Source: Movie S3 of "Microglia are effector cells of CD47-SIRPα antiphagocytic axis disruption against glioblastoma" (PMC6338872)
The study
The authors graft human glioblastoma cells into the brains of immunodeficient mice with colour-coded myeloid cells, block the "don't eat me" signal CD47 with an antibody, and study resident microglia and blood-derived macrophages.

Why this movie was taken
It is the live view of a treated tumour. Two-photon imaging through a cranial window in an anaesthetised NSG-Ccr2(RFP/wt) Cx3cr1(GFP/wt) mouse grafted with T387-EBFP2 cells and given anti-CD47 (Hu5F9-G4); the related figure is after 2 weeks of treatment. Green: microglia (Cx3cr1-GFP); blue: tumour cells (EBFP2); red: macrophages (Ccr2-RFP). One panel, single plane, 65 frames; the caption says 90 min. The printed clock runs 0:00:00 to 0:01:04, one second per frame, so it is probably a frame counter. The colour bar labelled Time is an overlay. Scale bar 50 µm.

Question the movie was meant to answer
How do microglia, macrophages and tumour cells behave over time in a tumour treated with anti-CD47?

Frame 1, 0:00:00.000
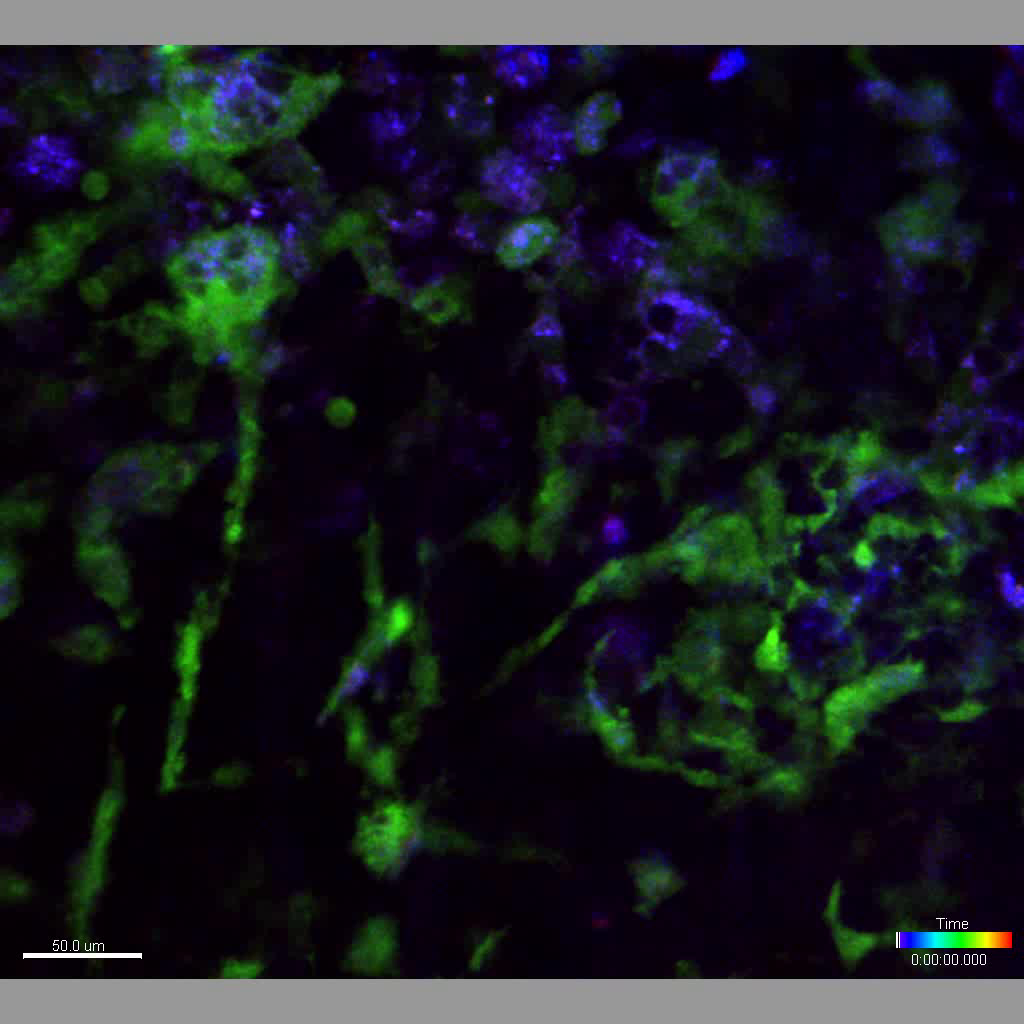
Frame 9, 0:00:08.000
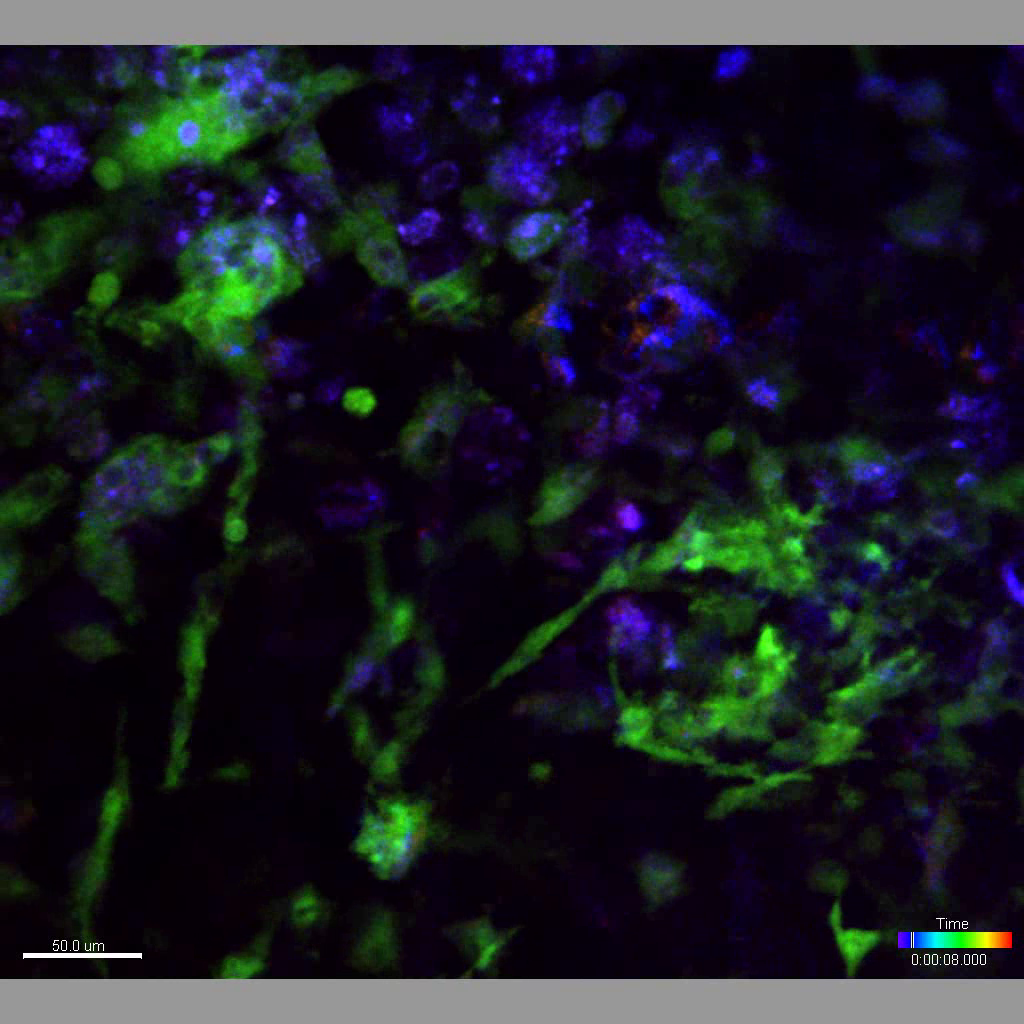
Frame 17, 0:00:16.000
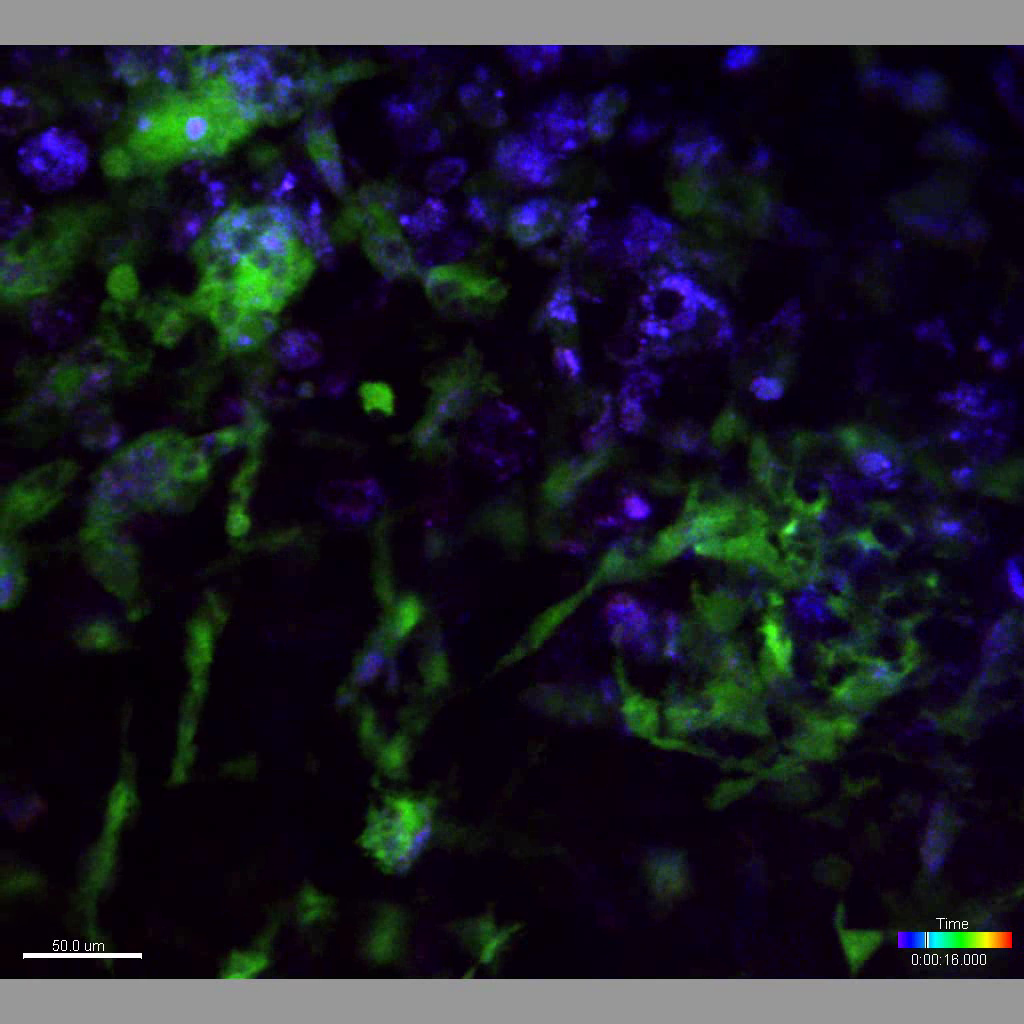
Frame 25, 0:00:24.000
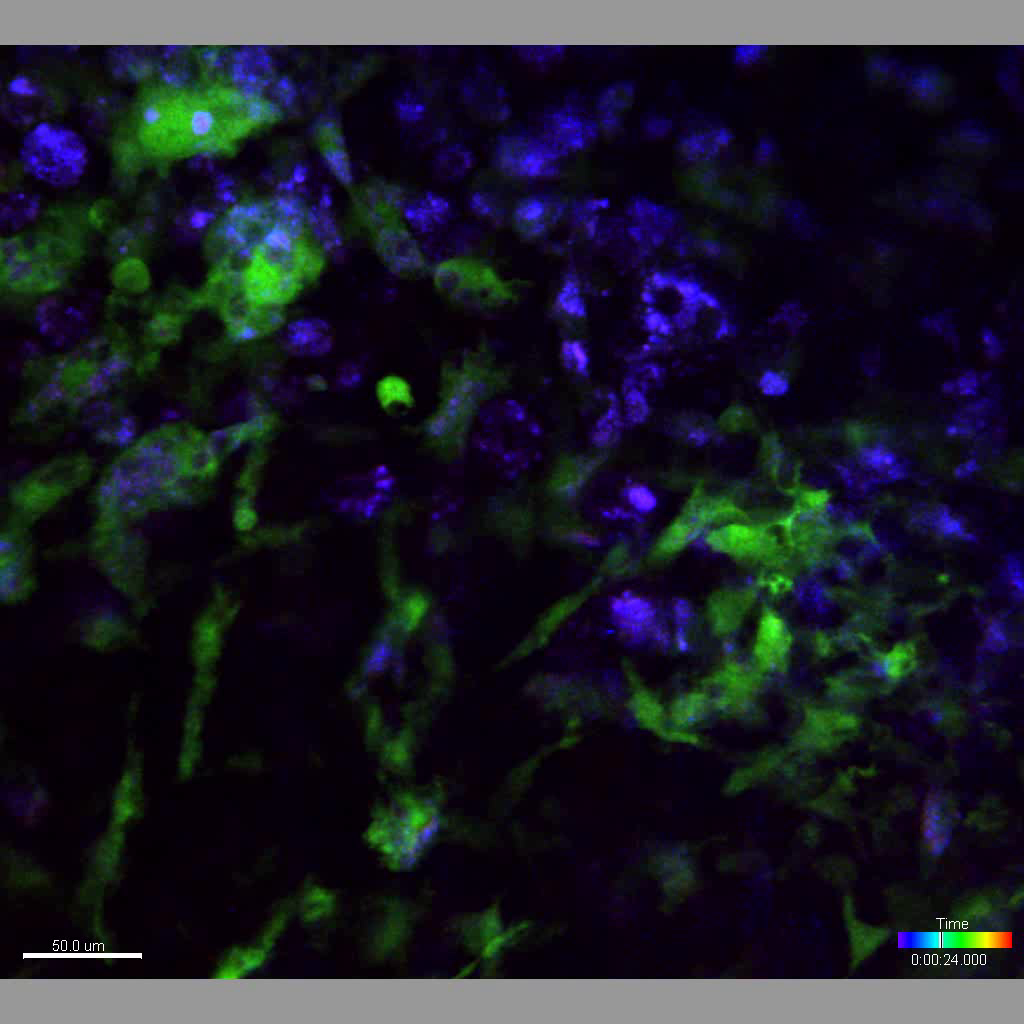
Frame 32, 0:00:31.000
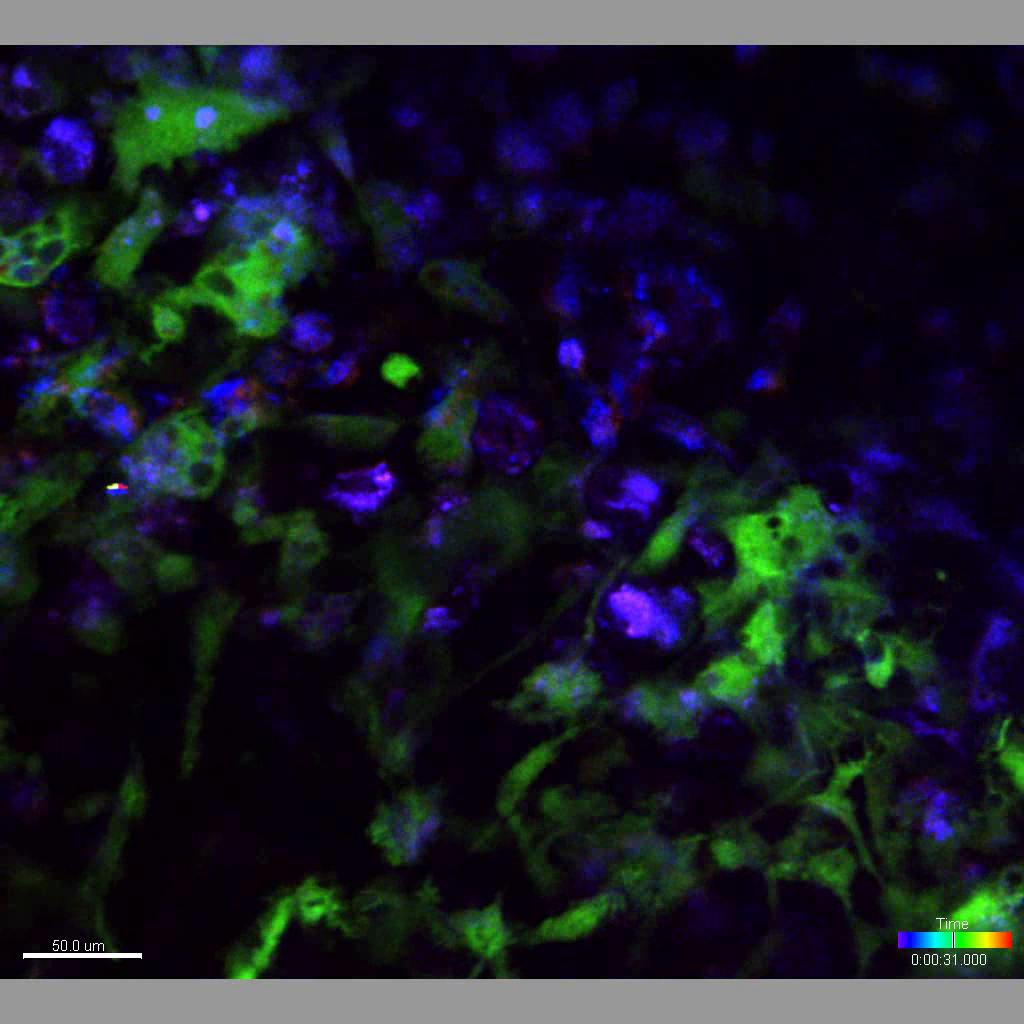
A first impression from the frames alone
A compact Cx3cr1-GFP cell may crawl through the tissue while its neighbours stay put, becoming notched as it goes. Seen: this smooth body, roughly 10-13 µm wide, shifts steadily one way. By eye it moves about 7 µm in the first 8 frames, while the strand cells, the compact cell at the foot of the central strand and the foamy microglia hardly move. By frame 25 it has gone about 20 µm, against 0-10 µm for various landmarks. It changes from round (1-8) to angular (10-15) to notched (17-28) to smooth again. The notes treated it as local reshaping and concluded that the microglia stay mostly in place. Known: reactive microglia usually move their processes and keep their somata in place, whereas monocytes and some rounded microglia crawl as compact cells. Inference: this may be a motile monocyte-like cell that is Cx3cr1-high and Ccr2-RFP-low, or an amoeboid microglia. It would then be the best candidate here for blood-derived involvement hidden in the GFP channel. The notch could be a phagocytic cup, an indented nucleus or a gripped unlabelled target. Regional drift is not excluded.

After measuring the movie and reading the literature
One round immune cell slips past drifting tissue
In a treated mouse brain tumour, one small round green immune cell shifts about 12 to 19 micrometres more than the tissue around it, but the image plane was moving too, so slow crawling cannot be told from a section sliding along a slanted cell.

First, what cannot be settled. Telling movement from sectioning needs depth at each time point, and this single-plane film has none. The claim is about one body in one movie.

The object is real. A smooth GFP disc 12-14 µm wide lies in the dark gap between the foamy microglia and the basket and is followable to about frame 49. It goes right and up and changes from round to notched to round.

The statement that its neighbours stay put fails. Tissue within 100 µm shifts (10.4,-8.4) µm by frame 25 and (16.7,-14.9) by frame 45, against (22.0,-8.1) and (35.6,-19.3) for the body. About half of the shift is therefore drift, and in frames 1-9 nine of 63 neighbours deviate as much. A residual of 11.6 µm remains by frame 25, matched by 0 of 49 neighbours, and 19.4 µm by frame 45. It is uneven and stalls in frames 13-23. The reader's first refutation, local registration, is not met.

The second, a slanted object crossed by a moving plane, remains open. The plane plainly moves: correlation falls to 0.16 after 32 frames. One of two neighbouring round bodies proves to be an end of a larger cell, and S4 shows a stalked bulb that vanishes. But those two neighbours travel with the tissue (residuals 0.8 and 2.3 µm), and the body's near-circular outline and steady diameter would require a straight rod crossed by about 38 µm of depth. These tests went against my earlier preference for sectioning. I now put real displacement at 45%, sectioning at 40% and local shear at 15%.

Nothing points to a blood-derived cell: its red-to-green ratio, 0.25-0.28, is no higher than in nearby microglia, and the paper treats GFP-bright RFP-negative cells as microglia. The hole contains no blue and resembles vacuoles in neighbours, so a phagocytic cup is not shown.

The paper does not describe this body. Its caption mentions a migrating microglial cell in the close-up; Fig. 5 tracks processes only and the Methods name no drift correction. Motile amoeboid Cx3cr1-GFP cells in brain tumours are known. Even if real, this is one example of known behaviour. Repeated z-stacks with a lineage marker would settle it.

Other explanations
1. The moving plane cuts a slanted or curved GFP body (soma or bulb), about 40%. For: plane change; 1 of 2 neighbouring round bodies turns out to be one end of a larger elongated cell once the plane moves (frames 25-35); in S4 a round bulb on a foamy cell's stalk vanishes. The outline's long axis lies within 30 degrees of the slide in 47% of frames (chance 33%), weakly for. Against: neither of the 2 neighbours slides relative to tissue, constant diameter, near-circular outline, no stalk seen for this body.

2. Local tissue shear or drift alone, about 15%. For: half of the vector is shared drift, and drift differs by region. Against: 0 of 49 objects within 100 µm match at frame 25. Very few landmarks lie within 40 µm (1 patch, residual 8.6 µm to it).

Lineage, separate from motion: body red/green ratio 0.25-0.28 against 0.33-0.41 in four microglial regions; the foot-cell value rests on only 9 pixels. So no Ccr2-RFP signal above bleed-through. The paper gates microglia as RFP-negative GFP-bright. This favours microglia; a Ccr2-low monocyte is not excluded.

Hole: vacuole, nuclear shadow, cup or unlabelled target look alike. It holds no blue. Neighbouring foamy cells have similar dark vacuoles.

Whole movie as a depth stack played as time: suggestive for S4 and S5 (180 frames each; Methods 1-µm steps over 100-200 µm). In S3 small spots lasting tens of frames argue against 1-µm steps. If true, no motion claim survives.

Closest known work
Nearest: PMC9798303 (opened, passages), two-photon Cx3cr1-GFP in GL261 glioma, amoeboid TAMs in the core and TAM speed tracked over 60 min. Same: migrating amoeboid GFP cells in living glioma. Differs: no anti-CD47, murine glioma.

PMC6323850 (opened, passages): CX3CR1-GFP somata in brain metastasis, velocity rising from 2.81 to 6.99 µm/min, confined and discontinuous. Same: soma motility in brain tumour. Differs: melanoma and much faster than the roughly 0.3 µm/min possible here (19 µm in about 61 min if the 90-min caption holds).

PMC13476746 (opened, passages): resident microglia migrate at about 3 µm/h to a laser lesion, independent of Ccr2. Same: soma translocation of resident cells. Differs: lesion, slower.

PMC6338872 (source, opened).

Left as new: only one possible example under anti-CD47, carrying a rimmed dark hole.

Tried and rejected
My first report said that a neighbouring round body also outran the tissue by 6-7 µm, read by eye. Tracking does not support it: 0.8 and 2.3 µm. I withdraw that, and I lower the slanted-section reading from 65% to 40%.

Global registration alone was not enough; local flow was used. Block phase correlation failed on a library argument and one linking script returned nothing, rerun in a check. Threshold tracking of the peers merged with neighbours, replaced by template tracking. The grey neighbour's template track jumped at frame 29 and is unused. Lifetime against size did not give a depth step. The 13-37 window in a check ends on a sheared frame.

